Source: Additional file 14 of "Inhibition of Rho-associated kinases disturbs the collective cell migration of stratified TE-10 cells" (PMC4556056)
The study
The authors grow TE-10 cells, a line from a human esophageal squamous cell carcinoma, at high density inside a silicone stencil on glass so that they pile up into a stratified sheet. They scrape off about half of the sheet with a glass slide, remove the stencil, and film the remaining sheet. They test what Rho-associated kinases (ROCKs) and RhoA do in its migration, using inhibitors and siRNAs.

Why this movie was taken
It is one of the inhibitor movies. The cells are treated with the ROCK inhibitor HA1077 (methods: hydroxyfasudil, 5 µM). This is a single phase-contrast view with no fluorescent marker; a companion file shows H2B-GFP nuclei. According to the methods, time-lapse images were taken every 15 or 30 min for 48 h, beginning 24 h after wounding, at 37 °C; which interval was used here is not stated. No clock or scale bar is visible in the frames supplied.

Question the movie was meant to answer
How do the edge of the sheet and the cells in it behave over time when ROCKs are inhibited with HA1077?

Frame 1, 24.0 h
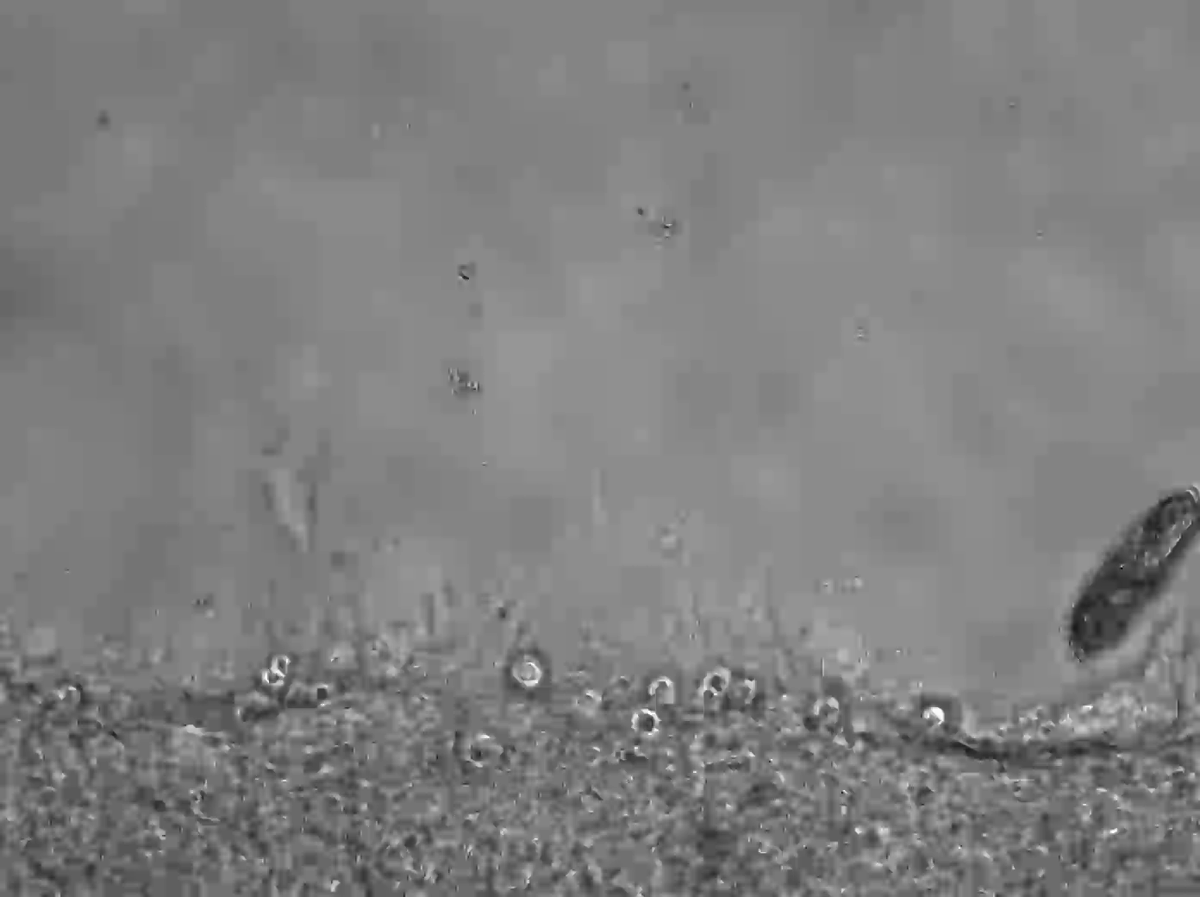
These TE-10 squamous carcinoma cells form a stratified sheet, with cells piled on one another and held together by cell-cell junctions, while those at the base grip the glass. Scraping has removed the neighbouring half, leaving a free edge facing bare substrate. In other epithelia, edge cells advance by Rac-driven actin protrusion, while RhoA-ROCK signalling raises myosin II activity, partly by inhibiting myosin phosphatase. The resulting contraction retracts cell rears, tensions junctions and can build an actin cable along the margin. HA1077 should weaken that contractile arm, so the movie tests whether the sheet needs it to advance as a unit or is held back by it.

At 24 h after wounding, the sheet is dense and multilayered, its packed cells scattering light into a coarse texture, and the open area is almost cell-free. Along much of the margin, faint, thin material extends beyond the thick sheet, probably flattened cells or protrusions already spreading onto the glass. Rounded, refractile cells sit along the edge; they could be loosely attached, dividing or dying. At one end the margin is ridged, perhaps a fold left by scraping, and a dense elongated mass beside it is probably a detached sheet fragment. One frame cannot show movement or a drug effect.

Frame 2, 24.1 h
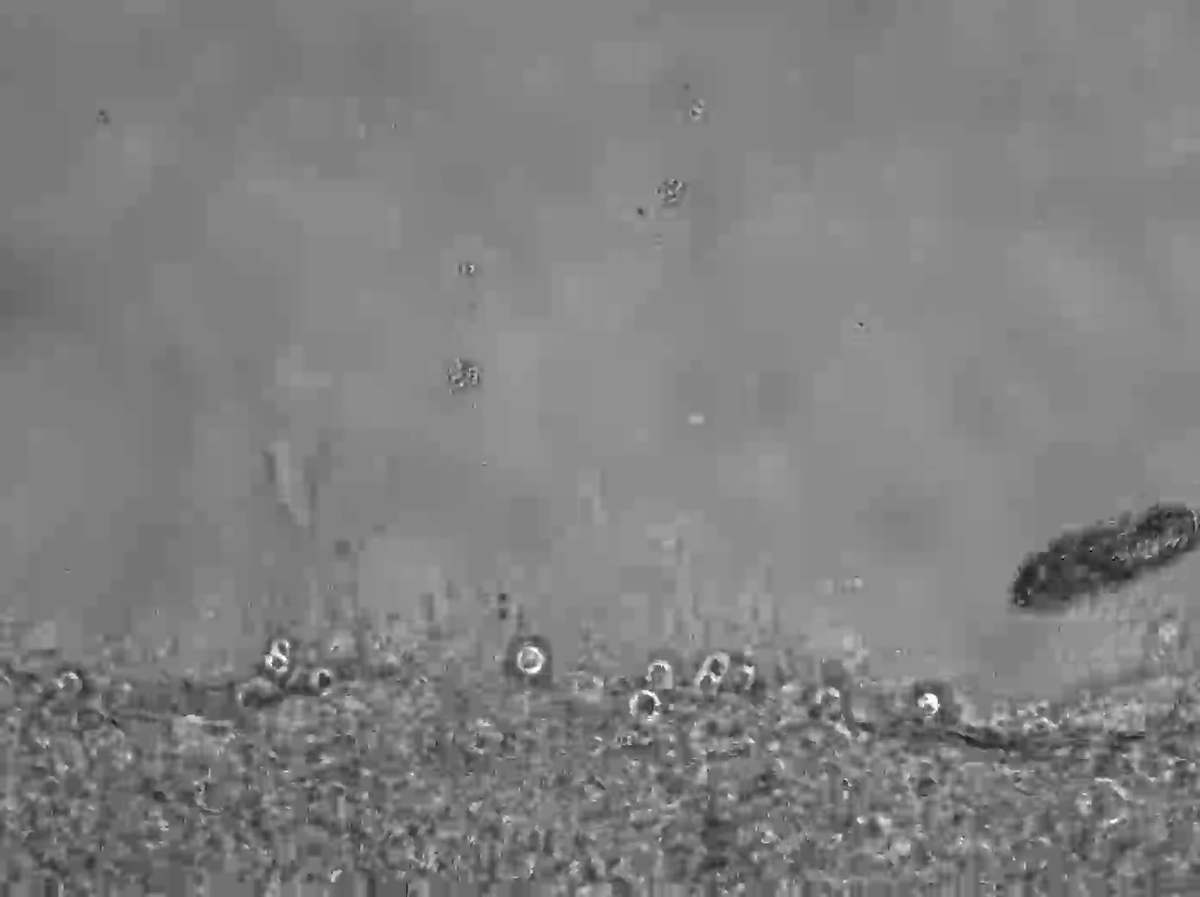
The sheet shows no advance of its own over this first step. The rounded cells along the edge, the coarse tissue behind them and the clearest cluster of specks on the glass all move toward the open area by nearly the same small distance, less than half a rounded-cell diameter. That is a shift of the whole field, not a basal layer pulling on the glass, so nothing here can be attributed to HA1077. Because the rounded cells also keep their spacing, the junctions and adhesions holding the margin appear undisturbed.

The one real change is probably passive: the dense mass swings as a unit, its free end sweeping away from the sheet while the other stays near the field's border. That suggests a loose flap or fragment, perhaps tethered at one end, moved by fluid or by its attachment, so "detached" may be too strong. Its swing exposes more of the thin, spread cell layer ahead of the ridge. New images arrive about every 30 min in this film, so this step probably spans about half an hour, longer than the label suggests, and still too short for these slowly spreading cells to gain visible ground.

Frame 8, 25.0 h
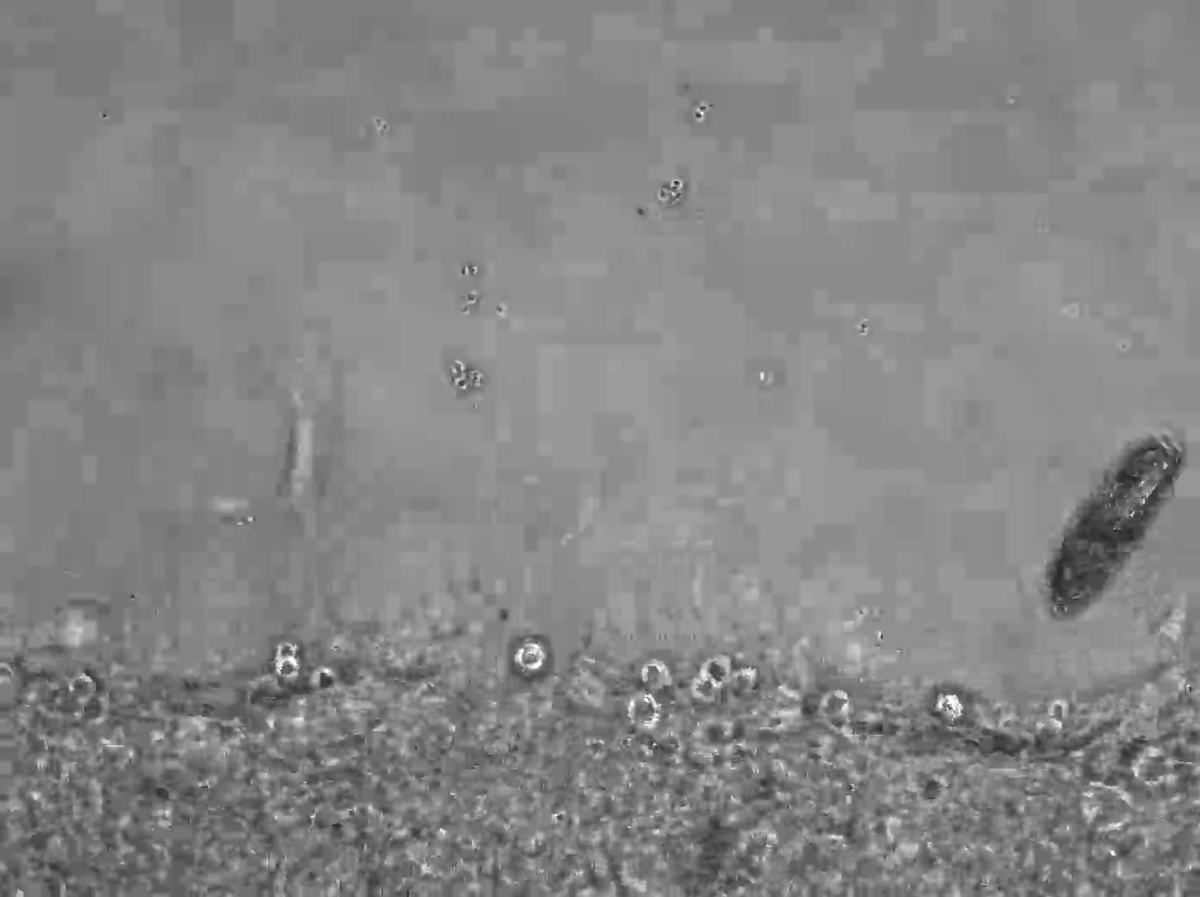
The sheet holds its position over most of its margin: against specks on the glass, neither its edge cells nor the tissue behind them advances measurably. Most rounded cells along the edge stay beside the same neighbours and none moves clearly toward bare glass. One refractile cell slides along the margin by roughly its own diameter while nearby cells move less, so it is probably loosely held on top, not carried by the layer beneath. Only near the dense mass does the edge seem to change, as the ridge bows upward toward the open area. That could be local advance or relaxation of a fold.

The dense mass keeps its shape and length while turning steeper. Both ends now lie in view with no visible tether, which favours a loose tissue fragment swung by fluid over active migration. ROCK inhibition has thus not produced visible scattering or rapid advance here, but without an untreated comparison its effect cannot be judged.

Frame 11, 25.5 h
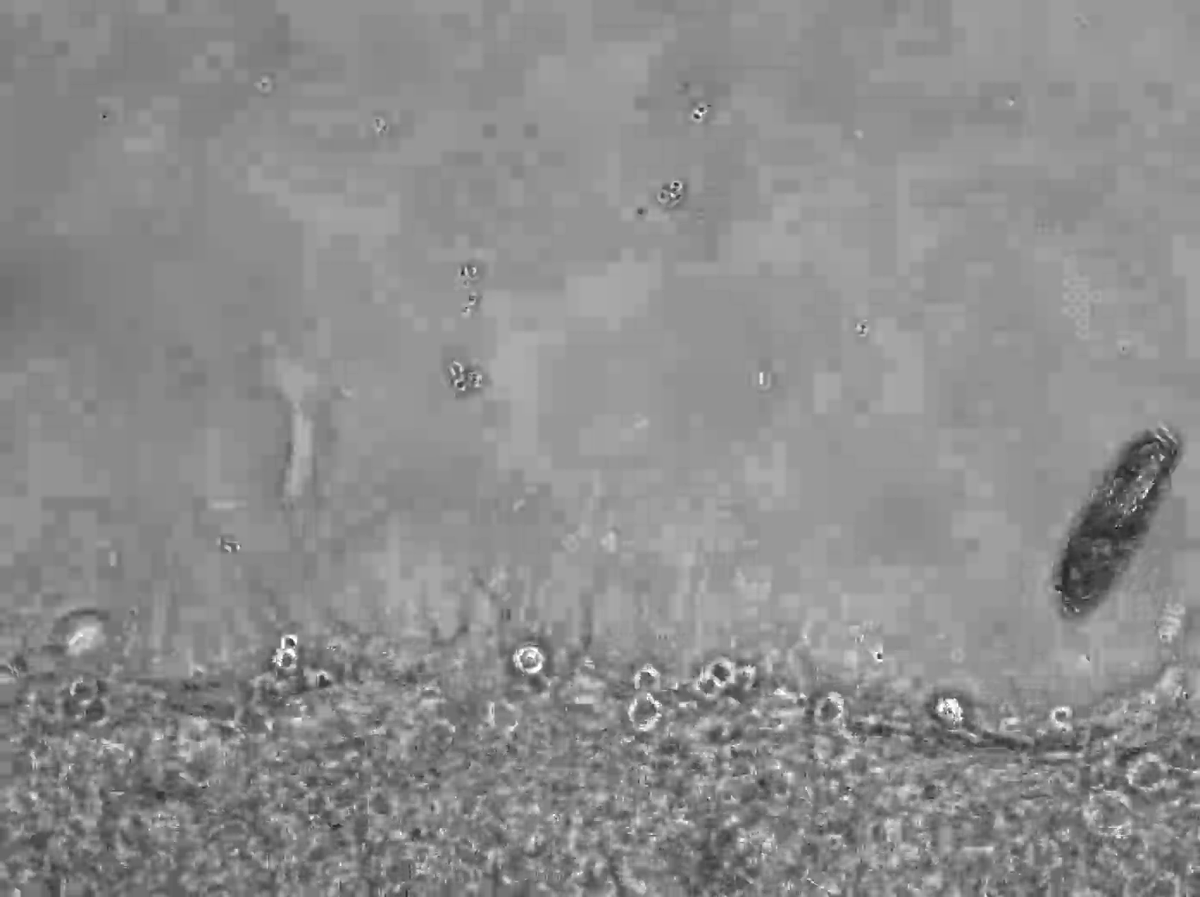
The sheet still holds its margin, so half an hour brings no measurable collective advance. The rounded cells along the edge keep their places and neighbours to within a fraction of a cell diameter, and nothing near the sheet breaks away onto the glass. The junctions therefore still seem to hold the margin together under HA1077.

Fine, roughly parallel streaks running outward from the margin are now clearer over the middle of the edge. They are probably thin lamellae or slender protrusions of basal cells gripping the glass, or trailing fibres left by weakly retracting cells, as ROCK inhibition produces in other cell types. The picture sharpens abruptly at this step, though, so they may have been there already rather than newly extended.

Beside the dense mass, the ridge looks thinner but its outline has not moved outward, which gives no support to the local advance I raised last time. The mass itself turns slightly steeper without changing shape, still consistent with passive rotation.

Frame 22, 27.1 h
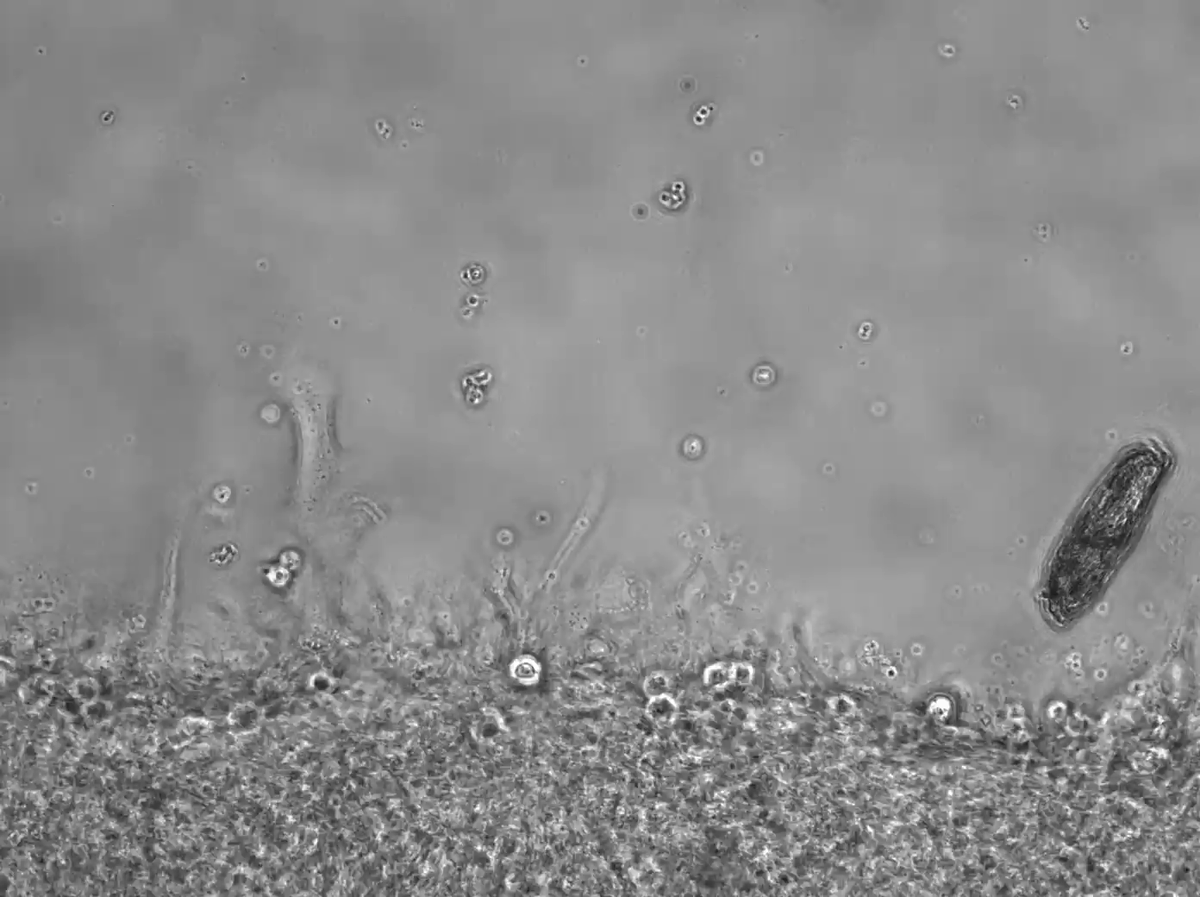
The thick sheet still does not advance as a unit, and its lasting rounded edge cells stay put or sit slightly back from the open area. What becomes clear ahead of it is a fringe of thin, spread material with slender processes reaching onto the glass. One flattened cell, or broad protrusion, has a fan-shaped front and a narrow stem pointing back to the sheet. That shape fits Rac-driven spreading at the front with weak myosin contraction at the rear, as ROCK inhibition causes in other cells. The fan barely moves, however, and the image sharpens again, so I cannot claim that most processes are newly grown.

Loosely held cells do change: a refractile cluster leaves the margin abruptly and reappears a few cell diameters ahead, while a large rounded body farther along the edge disappears late. Such jumps suggest detachment and passive displacement, not crawling. The dark ridge also fades, perhaps a fold flattening. The dense mass now shifts slightly back toward the sheet, probably still drifting.

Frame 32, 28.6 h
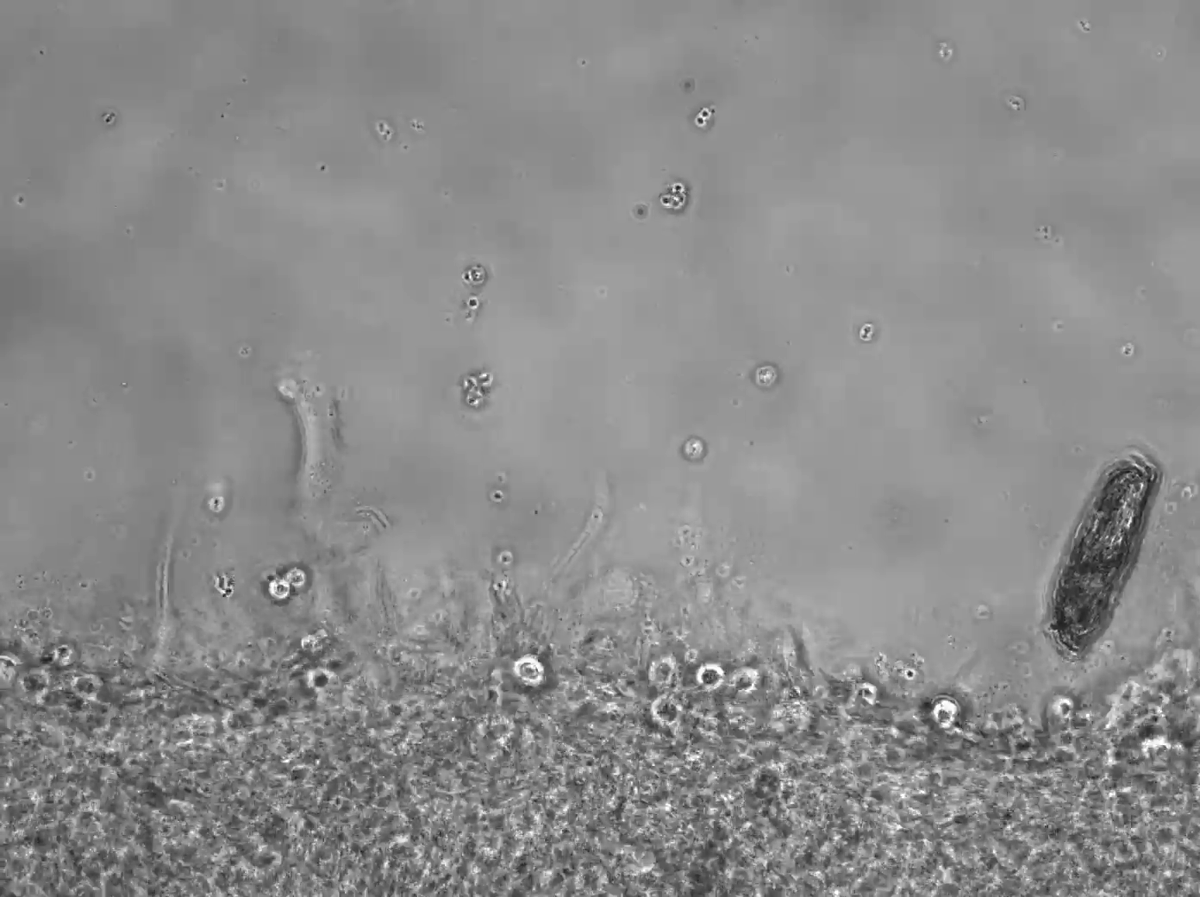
The sheet begins to creep, though far too slowly to read as wholesale advance. Relative to specks on the glass, the nuclei in the companion H2B-GFP film of this same field edge outward by about a tenth of a nuclear length, at the front and deeper in alike. The rounded edge cells stay within a fraction of a cell diameter of their positions, and no cell clearly breaks away onto the glass. The margin therefore remains coherent under HA1077, with no sign of scattering.

The long processes ahead of the sheet keep their positions, and one mid-margin process fades rather than lengthening. The fan-tipped stem belongs to a spread cell, not to an abandoned fibre: the companion film shows one intact nucleus beside its sheetward end. Its front has nevertheless stalled. A small rounded body settles at its tip by 27.6 h and stays, perhaps catching on adhesive material there.

Along the margin, two touching rounded cells gradually part. The companion film shows no separating chromosomes at that site, so neighbours loosening is likelier than daughters finishing division.

The dense mass turns steeper and drifts toward the sheet until about 28.2 h, then nearly stops, consistent with a loose fragment coming to rest.

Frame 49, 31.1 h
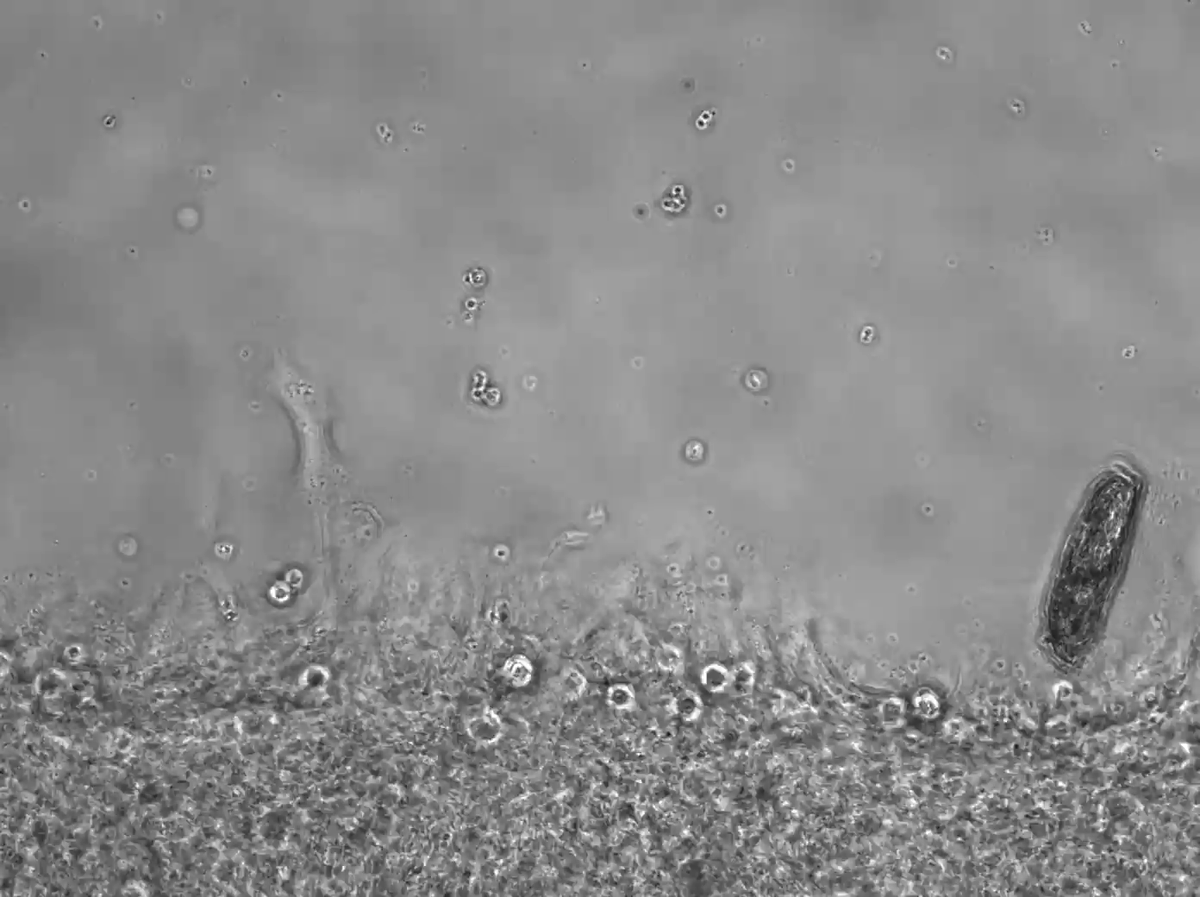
The edge is remodelling locally while the nucleated layer creeps outward behind it, by about a sixth of a nuclear length against the glass in the companion H2B-GFP film. The thin layer ahead of the thick sheet looks denser and, toward the end opposite the dense mass, reaches roughly a cell diameter farther onto the glass. Basal cells are probably spreading there, while most rounded cells on the margin shift only slightly sideways.

The processes behave differently. The fan-tipped one extends its forked tip slightly and its stem looks more drawn out by 31.1 h, as a living cell anchored at both ends would. A long neighbouring process fades away, and the mid-margin one shortens into a compact body late on, so retraction remains possible under HA1077.

Beside the dense mass, the ragged margin disappears abruptly between 29.1 and 29.9 h, too fast for crawling and more like a loose flap lifting off. Curved strands then border the concave edge, perhaps elongated cells under tension; actin cables cannot be identified without a label. The dense mass resumes turning, so it had not settled as I suggested.

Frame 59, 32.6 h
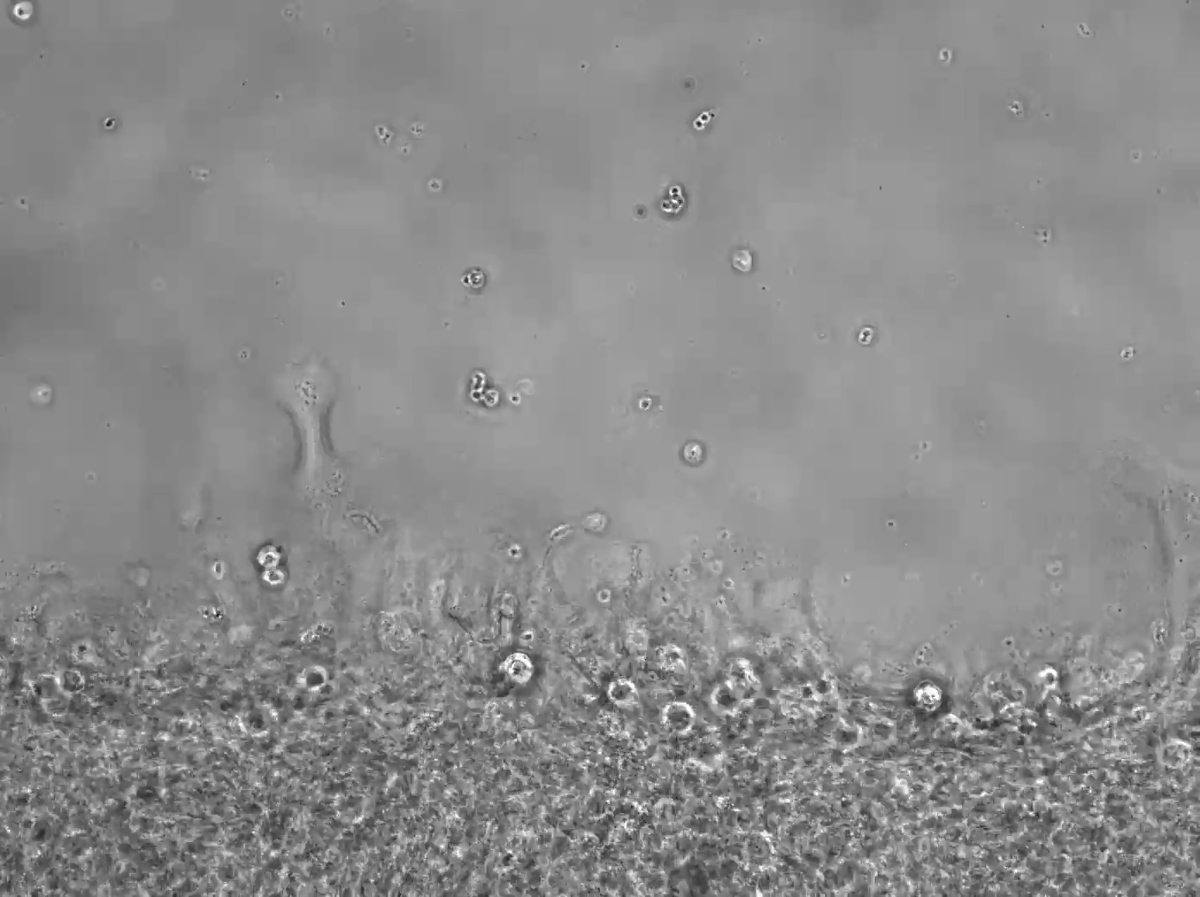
The sheet is creeping, not anchored: against specks on the glass, the coarse tissue and the nuclei beneath it in the companion H2B-GFP film move outward together by about a tenth of a nuclear length. The larger visible changes are in the thin layer ahead. The fan-tipped process swaps its forked tip for a broad, nearly symmetric fan and its sides bow inward, but its front gains no ground. That shape suggests living lamella stretched between adhesions at both ends, with some tension remaining under HA1077.

A second long process becomes clear at the far side of the concave margin by 32.2 h, ending in a faint fan. The dense mass partly hid this area, so it may be older. With the spread layer opposite, it frames an inward-curving edge, as when tissue pulls between a few adhesive points. The mid-margin process, which I described as shortening into a compact body, is again a thin curved strand with a rounded tip, so it had not fully withdrawn.

One touching rounded pair pivots and moves about a cell diameter outward, probably carried or loosely held. The dense mass vanishes between 32.2 and 32.6 h, supporting a loose fragment that floated away.

